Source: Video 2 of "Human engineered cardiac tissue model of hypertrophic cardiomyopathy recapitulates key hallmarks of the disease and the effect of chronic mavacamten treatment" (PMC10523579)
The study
The authors build 3D engineered cardiac tissues from human iPSC-derived cardiomyocytes and human ventricular cardiac fibroblasts (10:1) in a hydrogel, suspended between two flexible polymer (POMaC) wires. They compare tissues carrying the cardiomyopathy mutation MYH7-R403Q with the gene-corrected control (WT), and test drugs on them.

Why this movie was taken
It is the untreated recording of a tissue filmed again with 100 nM isoproterenol in Video 3. The file number points to the untreated one; the frames have no treatment label. Genotype is not stated. The tissue was loaded with the calcium dye Calbryte630 AM (shown red, brighter when calcium rises) and imaged at 37°C; the methods give field stimulation at 1 Hz. Single panel: part of one tissue, with a bright vertical band at the right edge that is probably a wire (the paper calls the wires fluorescent; the band is not labelled). Scale bar 100 µm. No clock; frame interval not given; about half the frames are duplicates.

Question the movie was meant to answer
How does the calcium signal in the untreated tissue behave over time and across the visible region?

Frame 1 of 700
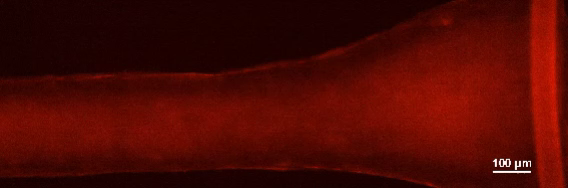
This engineered strip of human heart muscle packs iPSC-derived cardiomyocytes and about a tenth as many ventricular fibroblasts into a hydrogel that the cells have compacted. The strip is roughly 250 µm wide along its shaft and flares toward what is probably the flexible wire anchoring it, a shape expected of a tissue pulling against a fixed support.

In cardiomyocytes generally, each action potential opens L-type calcium channels, and the entering calcium triggers a larger release from the sarcoplasmic reticulum through ryanodine receptors. Calcium binds troponin C and myosin pulls on actin; SERCA and the sodium-calcium exchanger then clear it. Gap junctions carry excitation from cell to cell, so a well-coupled tissue should rise and fall almost together at the pacing rate. The recording tests that without isoproterenol, giving a baseline for β-adrenergic stimulation.

Here Calbryte630 gives a moderate, diffuse signal, strongest along the tissue's core and weaker near its margins and the wire. Because the dye is not ratiometric, this gradient may reflect thickness or loading rather than calcium. The thin bright rim is probably flattened surface cells, perhaps fibroblasts. One frame cannot show whether the muscle is resting or partway through a transient; the coming frames must set that baseline.

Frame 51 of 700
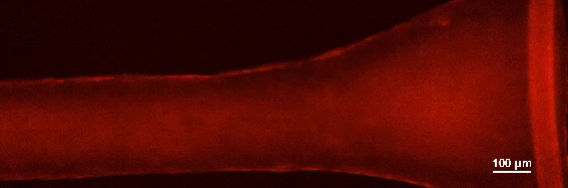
The tissue completes one beat and is nearly relaxed again, so frame 1 can now be read as close to rest. Calbryte630 rises along the shaft, flare and margins around frame 17-18, while the wire is still within about 1 µm of its resting position. That early rise is therefore unlikely to come from movement and fits calcium release preceding force.

The muscle then shortens and pulls the wire inward by about 42 µm, furthest near frame 34, bringing into view a thin layer of tissue beyond it. The shaft swings sideways at the same time, by up to about 30 µm far from the wire. The signal is already falling by then, as expected if calcium clearance leads relaxation. SERCA and the sodium-calcium exchanger probably remove the calcium, crossbridges detach, and the wire's elastic recoil restretches the strip.

The visible region brightens together with no resolvable travelling front, suggesting good coupling or simultaneous capture by field stimulation. Because the rim brightens too, it probably includes cardiomyocytes, not just fibroblasts, though focus changes during motion may add to its later brightness.

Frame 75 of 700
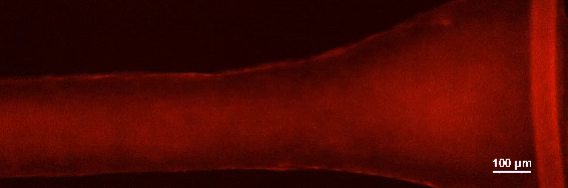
The tissue passes through diastole: the muscle finishes its last bit of lengthening and then waits, with no second beat. The wire recoils outward only about another 5 µm, settling by roughly frame 59 and holding there, so most crossbridges that were pulling on it have probably detached.

Calbryte630 fades slightly further along the shaft and flare, including after the wire has stopped moving. This slow tail fits the last calcium being returned to the sarcoplasmic reticulum by SERCA or pushed out by the sodium-calcium exchanger, although slow dye unbinding or some bleaching could add to so small a decline. The glow that remains need not mean high diastolic calcium, since a single-wavelength dye also reports its loading and the tissue's thickness.

No patch of muscle brightens on its own and the wire does not twitch, so no spontaneous release or extra beat is visible at this resolution between beats.

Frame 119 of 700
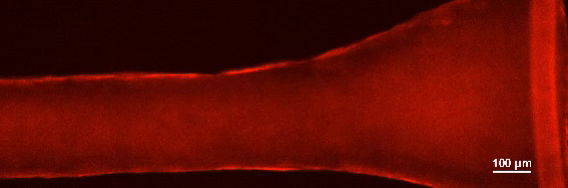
The tissue fires its second beat, and the current frame catches calcium up before visible force. After a long quiet diastole through frame 112, Calbryte630 jumps by frame 119 along the shaft, flare and both margins, and in the tissue just beyond the wire, while the wire is still at its resting position. The onset comes about 100 frames after the first, consistent with regular pacing, though only two beats are available. An abrupt rise after a flat baseline fits triggered ryanodine-receptor release across coupled cells; any wavefront was too fast to resolve here.

The margins gain much more than the core: the shaft margin's signal about doubles while the core gains roughly 15%. Surface cells may load dye better, while haze from the thick interior probably dilutes its transient; weaker cycling in the core is also possible. Because the rim flares before any visible motion, focus change is an unlikely main cause, strengthening the case for cardiomyocytes there.

Two short stretches of the margin, each roughly 50-60 µm long, gain far less. The one where shaft meets flare was at least as bright as its neighbours at rest, so it holds dye but barely cycles and may be a fibroblast. The other, about 250 µm nearer the wire, was dim at rest and could instead be poorly loaded or out of focus.

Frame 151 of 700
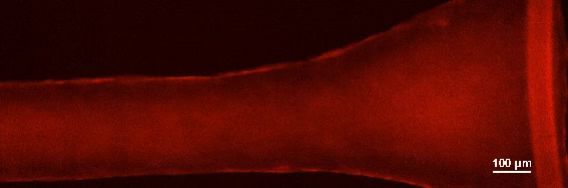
The tissue turns its second calcium rise into a contraction and is already most of the way through relaxation. Crossbridges engage within a few frames of the release: the wire has moved about 18 µm inward by frame 124 and peaks just over 40 µm near frame 135-137. That matches the first beat's excursion, about 100 frames later, so peak shortening also fits regular pacing with steady force.

Calbryte630 is still high in the margins at frame 124 but weakens as shortening continues, so calcium clearance again begins before the muscle relaxes. The lag probably reflects the time crossbridges need to form and detach after troponin binds and loses calcium. The wire then recoils, slowly at first, and by frame 151 lies within roughly 10 µm of rest while shaft, flare and rim dim together.

The shaft again swings sideways and returns, farther with distance from the wire, perhaps because a slightly curved strip straightens under tension or the pull is uneven. The wire's outer edge is about 25% brighter than at rest at frame 125 but only about 5% brighter at frame 147, although the wire sits in nearly the same place. Position alone cannot explain that, so dye-loaded muscle around the wire probably adds a calcium signal, though tilt could differ between pull and recoil.

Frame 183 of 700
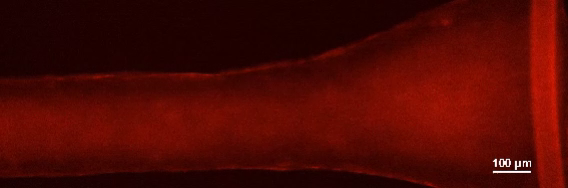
The tissue finishes relaxing and enters its second diastole. The wire recoils its last 8 µm or so and is still from about frame 162, roughly 100 frames after it settled in the first beat, so the end of relaxation repeats on schedule along with calcium onset and peak shortening. The shaft swings back sideways by a similar amount and then holds, as expected when tension leaves a slightly curved strip.

Calbryte630 dims mainly along the margins, where the transient was largest, and most of that loss comes before the wire settles. The core and flare change little, so the glow left there is probably mostly baseline dye signal from thick tissue. SERCA and the sodium-calcium exchanger have probably brought calcium low enough for most crossbridges to detach, since the wire returns close to its earlier resting position with no visible build-up of residual tension.

No local flare or extra twitch interrupts the pause, so this diastole too looks quiet at this resolution.

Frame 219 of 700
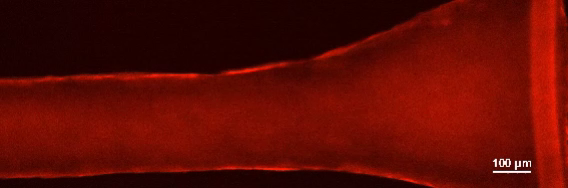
The tissue fires its third beat after a quiet diastole, and the current frame again catches calcium release before visible shortening. Calbryte630 shows no steady climb through frame 213, then jumps by frame 219 along both margins, through the shaft and flare and just beyond the wire, which is still essentially at rest. Onset again comes about 100 frames after the last, so two successive intervals match. Pacing explains this well, though a steady spontaneous rhythm, common in iPSC-derived cardiomyocytes, would look similar.

Separate stretches of the margin brighten together, including one that was faint at rest, so these surface cells are probably coupled or excited directly by the field. If the rhythm is 1 Hz, 100 frames is about a second. At velocities of several cm/s or more reported for comparable tissues, a wave would cross this roughly 1.5 mm within a few frames, so apparent synchrony cannot exclude propagation. The margins again gain most, and the short dim gap near the shaft–flare junction persists, suggesting a fixed local difference rather than beat-to-beat failure.

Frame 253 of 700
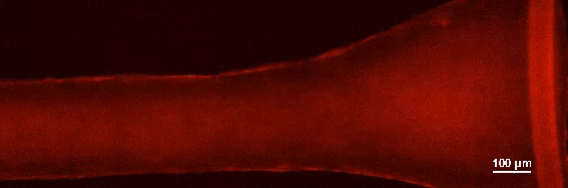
The tissue turns its third calcium release into one complete twitch and is almost relaxed again. Crossbridges pull the wire inward about 20 µm by frame 225 and just over 40 µm near frame 236, roughly 100 frames after the previous peak, so force shows no obvious change across three beats. The pull stays above half its peak for only about 22 frames, a fifth of the cycle, leaving most of it for diastole.

The wire and shaft occupy nearly the same positions at frames 225 and 247, yet Calbryte630 is clearly brighter along the margins, and in the layer beyond the wire, on the way in. With geometry matched, motion alone cannot explain that difference; it fits early calcium release driving shortening, and force outlasting calcium while crossbridges detach. Recoil starts slowly, then speeds up after frame 242, leaving about 6 µm at frame 253.

The margins do not dim in step. Near peak shortening the flare margin still keeps roughly four-fifths of its rise, and so does one stretch of the shaft margin, whereas the shaft margin next to the junction keeps little more than half. They converge by frame 253. Calcium removal may be slower in some surface cells, although tissue bunching or focus change during shortening could also hold the signal up.

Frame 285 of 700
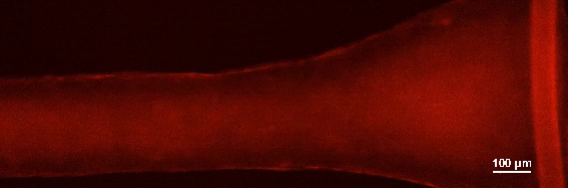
The tissue completes its third relaxation and rests, repeating the earlier two diastoles closely. Its wire recoils the last 6–7 µm, mostly by frame 258, and is essentially still from about frame 264, again roughly 100 frames after the previous settling. The shaft swings back alongside it, so residual tension is probably small and not visibly building up from beat to beat.

Calbryte630 loses its remaining margin signal mainly while the wire is still recoiling, with only slight fading afterward. This again suggests that most calcium is cleared before relaxation ends, leaving a small tail that SERCA and the sodium-calcium exchanger could explain. No part of the visible margin, shaft or flare brightens out of turn, and the wire does not twitch.

This repeatable relaxation is a useful untreated baseline: in cardiomyocytes generally, isoproterenol acts through PKA on phospholamban and troponin I to speed calcium uptake and relaxation.

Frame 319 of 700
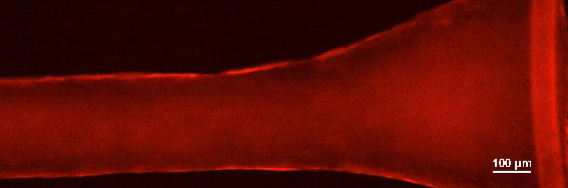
The tissue releases calcium for its fourth beat after another quiet diastole, and visible shortening has barely begun, if at all. Calbryte630 stays flat through frame 313, then jumps by frame 319 across shaft, flare and both margins. That is about 100 frames after the previous onset, so three intervals now match. If the rhythm is 1 Hz, the rise takes less than about 60 ms, as expected when L-type calcium entry triggers ryanodine receptors across many cells nearly together.

The muscle just beneath the rim, dark at rest, also brightens, making the shaft look more even from edge to core. The active layer therefore probably extends deeper than the surface cells, although glow from out-of-focus tissue could contribute.

The margin brightens on both sides of the dim gap in the same frame, so the gap causes no resolvable conduction delay. Each release looks much like the last, with no obvious strong-weak alternation.

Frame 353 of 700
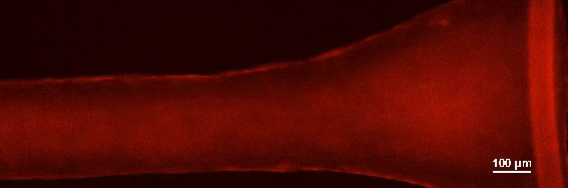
The tissue carries its fourth calcium release through a full twitch and is nearly relaxed again, matching the third beat. Crossbridges shorten the muscle fastest at the start, pulling the wire about 20 µm by frame 325 and about 40 µm near frame 336. Recoil begins slowly and then speeds up, leaving about 6 µm at frame 353, so force shows no obvious drift or strong-weak alternation.

The wire bends instead of sliding as a block: its lower visible part moves roughly half as far as the rest. This fits a flexible wire storing elastic energy during contraction and returning it to restretch the muscle; it also argues against whole-field drift.

Calbryte630 is already weakening along the margins before peak shortening. The muscle beneath the rim has darkened again by frame 353, with the shaft almost back in place. Its rise and fall support a calcium transient below the surface, though out-of-focus glow could still contribute.

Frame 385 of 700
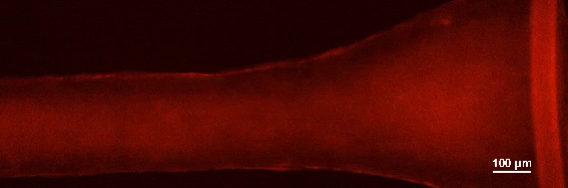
The tissue finishes its fourth relaxation and rests, much as it did after the first three beats. The wire recoils its last 6–8 µm, mostly by frame 358, and is essentially still from about frame 364, again roughly 100 frames after the previous settling. Its upper part travels farther than its lower part, so the elastic bend is unloading as crossbridges let go, and the shaft swings back sideways by several micrometres.

Calbryte630 fades along both margins and slightly in the core and flare, with some of this small loss coming after the wire stops. The last calcium removal could therefore outlast visible shortening, although a little bleaching or slow dye unbinding would look the same.

No patch brightens and the wire does not twitch, so no spontaneous release large enough to see occurs. R403Q has been linked to impaired relaxation in other work, but this repeatable recoil cannot reveal the genotype without the matched tissue.

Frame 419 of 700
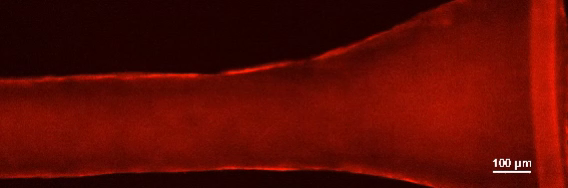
The tissue starts its fifth beat after another quiet diastole, with calcium rising as the muscle barely begins to shorten. Calbryte630 shows no sustained climb through frame 413, then jumps by frame 419 along both margins, through the shaft and flare and just beyond the wire, which has moved inward by a few micrometres at most. Four onset intervals now match at about 100 frames, within a few frames. If the tissue is paced, this regularity means that each stimulus probably captures it and calcium handling recovers in time; it says little about the tissue's own rhythm.

Rim stretches that were patchy at rest become nearly continuous, so many surface cells release calcium together. The short stretch at the shaft-flare junction again gains little, which fits a fibroblast or another non-cycling cell. A small bright spot in the flare behaves differently: it stands out less only because the muscle around it brightens by a similar amount, so it probably lies within or under cycling muscle and gives no sign of a silent cell. The darker muscle beneath the rim brightens as before, again with no resolvable wavefront.

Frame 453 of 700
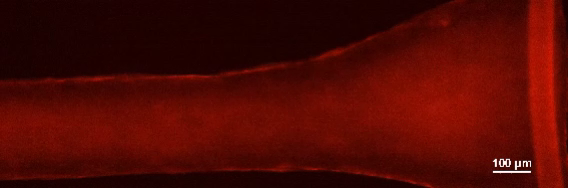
The tissue turns its fifth calcium release into a full twitch and is again nearly relaxed. Crossbridges pull the wire inward about 21 µm by frame 425, 36 µm by 430 and 42 µm near 436. It recoils only about 7 µm by 441, then faster, leaving roughly 5 µm at 453. Five beats with similar timing and excursion show no obvious fatigue, potentiation or alternans.

Calbryte630 fades along both margins throughout the pull, so force again outlasts the calcium signal, probably because crossbridges and the loaded wire respond more slowly than calcium is cleared.

The wire's outer edge is again much brighter at frame 425 than at 447, about 25% against 4% above rest, although the wire sits in nearly the same place. The rest of the wire band shows a smaller difference in the same direction, about 13% against 3%. Cardiomyocytes wrapped around the wire, or lying above and below it, probably contribute this calcium signal. Motion may still matter, since the edge was only modestly bright at frame 419 while the margins were already strong, and out-of-plane tilt could differ between pull and recoil.

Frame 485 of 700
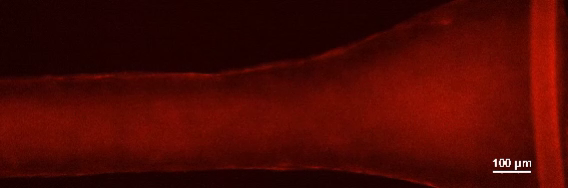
The tissue completes its fifth relaxation and enters another quiet diastole. The wire recoils its last 5–6 µm, mostly by frame 458, and then barely moves, again about 100 frames after the previous settling. The shaft swings back about 5 µm sideways and settles together with the wire, within a micrometre or two by frame 459-461, so no separate tension visibly lingers in the strip.

Calbryte630 fades along both margins mostly before frame 464, then stays nearly flat, while core and flare change little. Calcium removal by SERCA and the sodium-calcium exchanger is therefore probably almost complete, with most crossbridges released. No local flare or twitch interrupts the pause.

The wire's outer edge stays brighter than the rest of the wire throughout this rest. Some of that edge signal must therefore be steady, from the wire itself or a dye-loaded layer on it; only its extra brightness during the beat could report calcium.

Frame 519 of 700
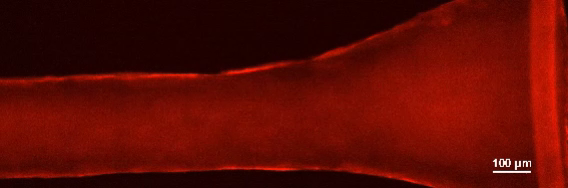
The tissue fires its sixth beat after another quiet diastole, with calcium again rising before the muscle shortens appreciably. Calbryte630 stays flat through frame 513, then jumps by frame 519 along both margins, in the darker muscle beneath them, through the shaft and flare, and just beyond the wire, which has moved only a few micrometres. Five onset intervals now match at about 100 frames, so the beat shows no visible dropout or drift in timing.

The short stretch at the shaft-flare junction, roughly 60 µm long, again hardly joins in: it gains less than 20% while the rim on either side about doubles, and stray light from those neighbours could supply even that. At rest it is at least as bright as they are, so neither poor dye loading nor poor focus explains it well; a non-cycling cell such as a fibroblast fits better.

The wire band also brightens by about 10% before much movement. Polymer should not vary with the beat, so this supports a calcium signal from cells around it, or glow from neighbouring muscle.

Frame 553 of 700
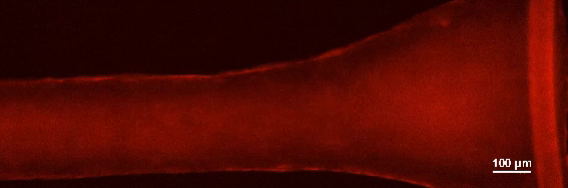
The tissue turns its sixth calcium release into another full twitch and is almost relaxed again. Crossbridges pull the wire inward about 21 µm by frame 525, 36 µm by 530 and 42 µm near 536. Recoil covers only about 6 µm by 541, then speeds up, leaving roughly 6 µm at 553. Excursion and timing match earlier beats, so output still shows no fatigue or alternans.

Calbryte630 fades along the shaft margins throughout the pull. The wire sits in nearly the same place at frames 530 and 541, and again at 525 and 547, yet margins and wire edge are brighter on the way in each time, so position alone cannot explain the signal. The wire edge peaks near 525–527, a few frames after the shaft margin near 521 and before peak shortening. That order fits calcium in nearby muscle, with tilt or focus perhaps adding to it, so the edge is still a poor timing marker.

As its neighbours fade, the low-gain stretch at the shaft-flare junction stands out less, supporting a dye-containing cell that does not cycle.

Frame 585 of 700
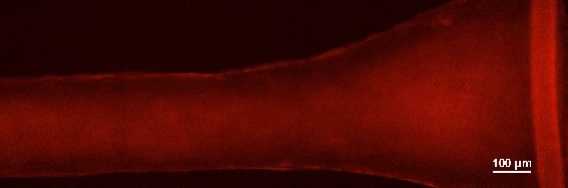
The tissue completes its sixth relaxation and rests. As the last crossbridges probably detach, the wire recoils its final 4-6 µm, nearly all by frame 558, and is still from about frame 564, again roughly 100 frames after it settled in the previous beat. The shaft swings back sideways by several micrometres, so tension is released along the strip as well as at its anchor.

Calbryte630 loses its remaining margin signal mostly by frame 564, then stays nearly flat, while core and flare dim only slightly. SERCA and the sodium-calcium exchanger have probably finished most calcium removal by then, leaving a glow that mainly reflects dye loading and tissue thickness.

No patch brightens out of turn and the wire does not twitch. Isoproterenol can provoke spontaneous calcium release in cardiomyocytes by raising sarcoplasmic reticulum load, so six visibly quiet diastoles are a useful baseline, although small local sparks would be missed at this resolution.

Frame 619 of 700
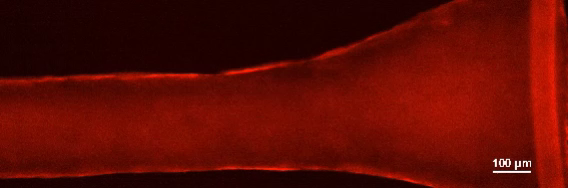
The tissue fires its seventh beat after another quiet diastole, and calcium again rises with little or no shortening. Calbryte630 stays flat through frame 613, then jumps by frame 619 along both margins and in the darker muscle beneath them, with a smaller gain in the flare and just beyond the wire, which has moved a few micrometres at most.

Each onset is caught only to within a few frames, but the error does not accumulate. Six cycles spanning about 600 frames fix the mean interval at 100 frames to within roughly 1%. Rhythm that steady strengthens the case for field pacing over spontaneous firing, which usually wanders more in iPSC-derived cardiomyocytes, though a stable intrinsic pacemaker is not excluded.

Along the shaft margin, a faint stretch between two brighter ones rises in the same frame but stays dimmer. Relative to its own resting signal it gains nearly as much as its neighbours, so its cells probably hold less dye or lie deeper; their calcium release need not be weaker. The short stretch at the shaft-flare junction again gains little, for the seventh time, while the margin beside it about doubles.

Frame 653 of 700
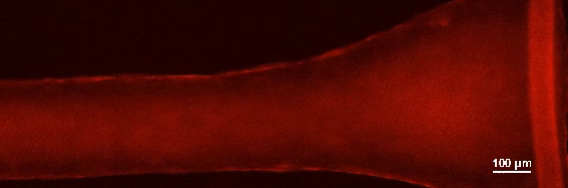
The tissue converts its seventh calcium release into a full twitch and has almost relaxed. Crossbridges pull the wire inward about 20 µm by frame 625, 34 µm by 630 and 40 µm near 636. Recoil covers about 6 µm by 642, then speeds up, leaving only a few micrometres at 653. Seven beats of matching timing and excursion show no visible fatigue, potentiation or alternans in this untreated tissue.

The thin layer beyond the wire travels with it, its outer surface staying about 40 µm away throughout pull and recoil. The tissue therefore probably wraps the wire and grips it without visible slipping, so shortening is passed to the wire and its elastic recoil back to the muscle.

A small bright spot on that layer is stronger at frame 625 than at 647, though it lies in nearly the same place. Calbryte630 along the margins fades in the same order. This supports calcium cycling in cells of the wrap, although tilt could differ between pull and recoil.

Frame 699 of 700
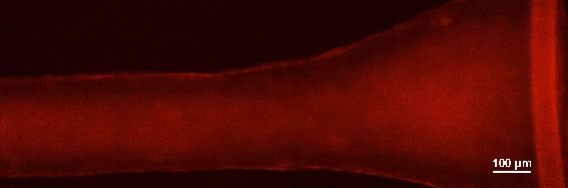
The tissue completes its seventh relaxation and the recording ends in diastole, before the next beat is due around frame 715–720. The wire recoils its last 6 µm or so by frame 661 and then holds, while the shaft swings back sideways by roughly 5 µm over the same period, so most crossbridges have probably released. Calbryte630 fades along both margins, mostly by frame 668, then stays nearly flat, consistent with SERCA and the sodium-calcium exchanger finishing most calcium removal. No patch brightens and the wire does not twitch.

Across the movie, the untreated muscle gives seven regular, similar calcium transients, each rising within a few frames throughout the visible region, preceding shortening and fading before relaxation ends. The margins change most, but thickness and dye loading prevent comparing calcium levels between regions. Pacing at 1 Hz is the likely cause of the regularity. How isoproterenol alters this baseline, and whether R403Q matters, needs the matched recordings.

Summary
This engineered heart muscle turns calcium release into force against an elastic load. In cardiomyocytes generally, excitation opens L-type channels, ryanodine receptors amplify the calcium, and SERCA and the sodium-calcium exchanger clear it. Here the tissue beats seven times. Calbryte630 rises near frames 17, 119, 219, 319, 419, 519 and 619, before appreciable shortening. The muscle then pulls the wire inward by about 42 µm, peaking near frames 34, 136, 236, 336, 436, 536 and 636, while the shaft swings sideways by up to about 30 µm. Calcium signal in the margins is already falling before peak shortening, so force outlasts it, probably because crossbridges detach slowly. The wire's recoil restretches the muscle, which settles about 45 frames after each onset and rests for more than half the cycle. Excursion varies by only about 1 µm between beats, with no visible fatigue, alternans, extra or dropped beat. With no clock, 100 frames equals one second only if pacing was 1 Hz.

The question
The untreated tissue produces seven regular, similar calcium transients, 100 frames apart, separated by visibly quiet diastoles. Margins, shaft and flare begin to brighten in the same recorded frame (compare 519 with 183 and 699), with no ordered wavefront. Size and shape differ by place. The shaft margin roughly doubles, the core and flare interior gain about 11–18%, and one short stretch at the shaft-flare junction gains little. The flare margin peaks a few frames after the shaft margin and stays high longer, then the two converge. The movie answers clearly for rhythm and repeatability, but only partly for space: motion, thickness and uneven loading prevent comparison of calcium levels, a fast wave could be missed, and only part of the tissue is shown.

The companion recording of the same tissue with isoproterenol helps read this baseline. Its onsets stay 100 frames apart, although isoproterenol raises the rate of spontaneously beating iPSC heart tissue (PMC7645446), so field pacing very probably sets the rhythm in both. If the frame rates match, the drug raises the wire's excursion to about 69 µm, shortens the pull at half-height from about 22 to 17 frames, and brings the shaft-margin signal down to a fifth of its peak in about 24 instead of 32 frames. Genotype cannot be told from either recording.

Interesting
A stretch of margin roughly 60 µm long, where shaft meets flare, is at least as bright as its neighbours at rest but gains only about a quarter at each peak while they gain 120% or more. It gains equally little under isoproterenol. Good resting signal argues against poor loading or focus, so a fibroblast or another non-cycling cell fits; stray light may supply its small rise. Confidence is moderate to high that it cycles weakly, moderate about its identity; troponin T and vimentin staining after imaging, plus a z-stack, would test this. A second weak stretch about 250 µm nearer the wire is dim at rest and less certain.

The margins show much larger transients than the core. Out-of-focus haze and better dye loading at the surface are likely, but weaker calcium cycling in a poorly supplied interior is possible. Confidence in the difference is high, in its cause low. Optical sectioning with a genetically encoded indicator in motion-arrested tissue would separate these; the same test would show whether the flare margin's broader signal is slower calcium removal or bunching near the wire.

The wire band brightens about 10–14% before each inward movement, much like the muscle core. Followed as it moves, it stays bright through the pull and then fades with the muscle; its outer edge is about 25% above rest on the way in but about 5% at the same position on the way back. Cells around the wire, or glow from nearby muscle, therefore probably carry a calcium signal, with tilt a possible addition. Confidence is moderate; repeat with blebbistatin, using confocal sections and a bare-wire control.

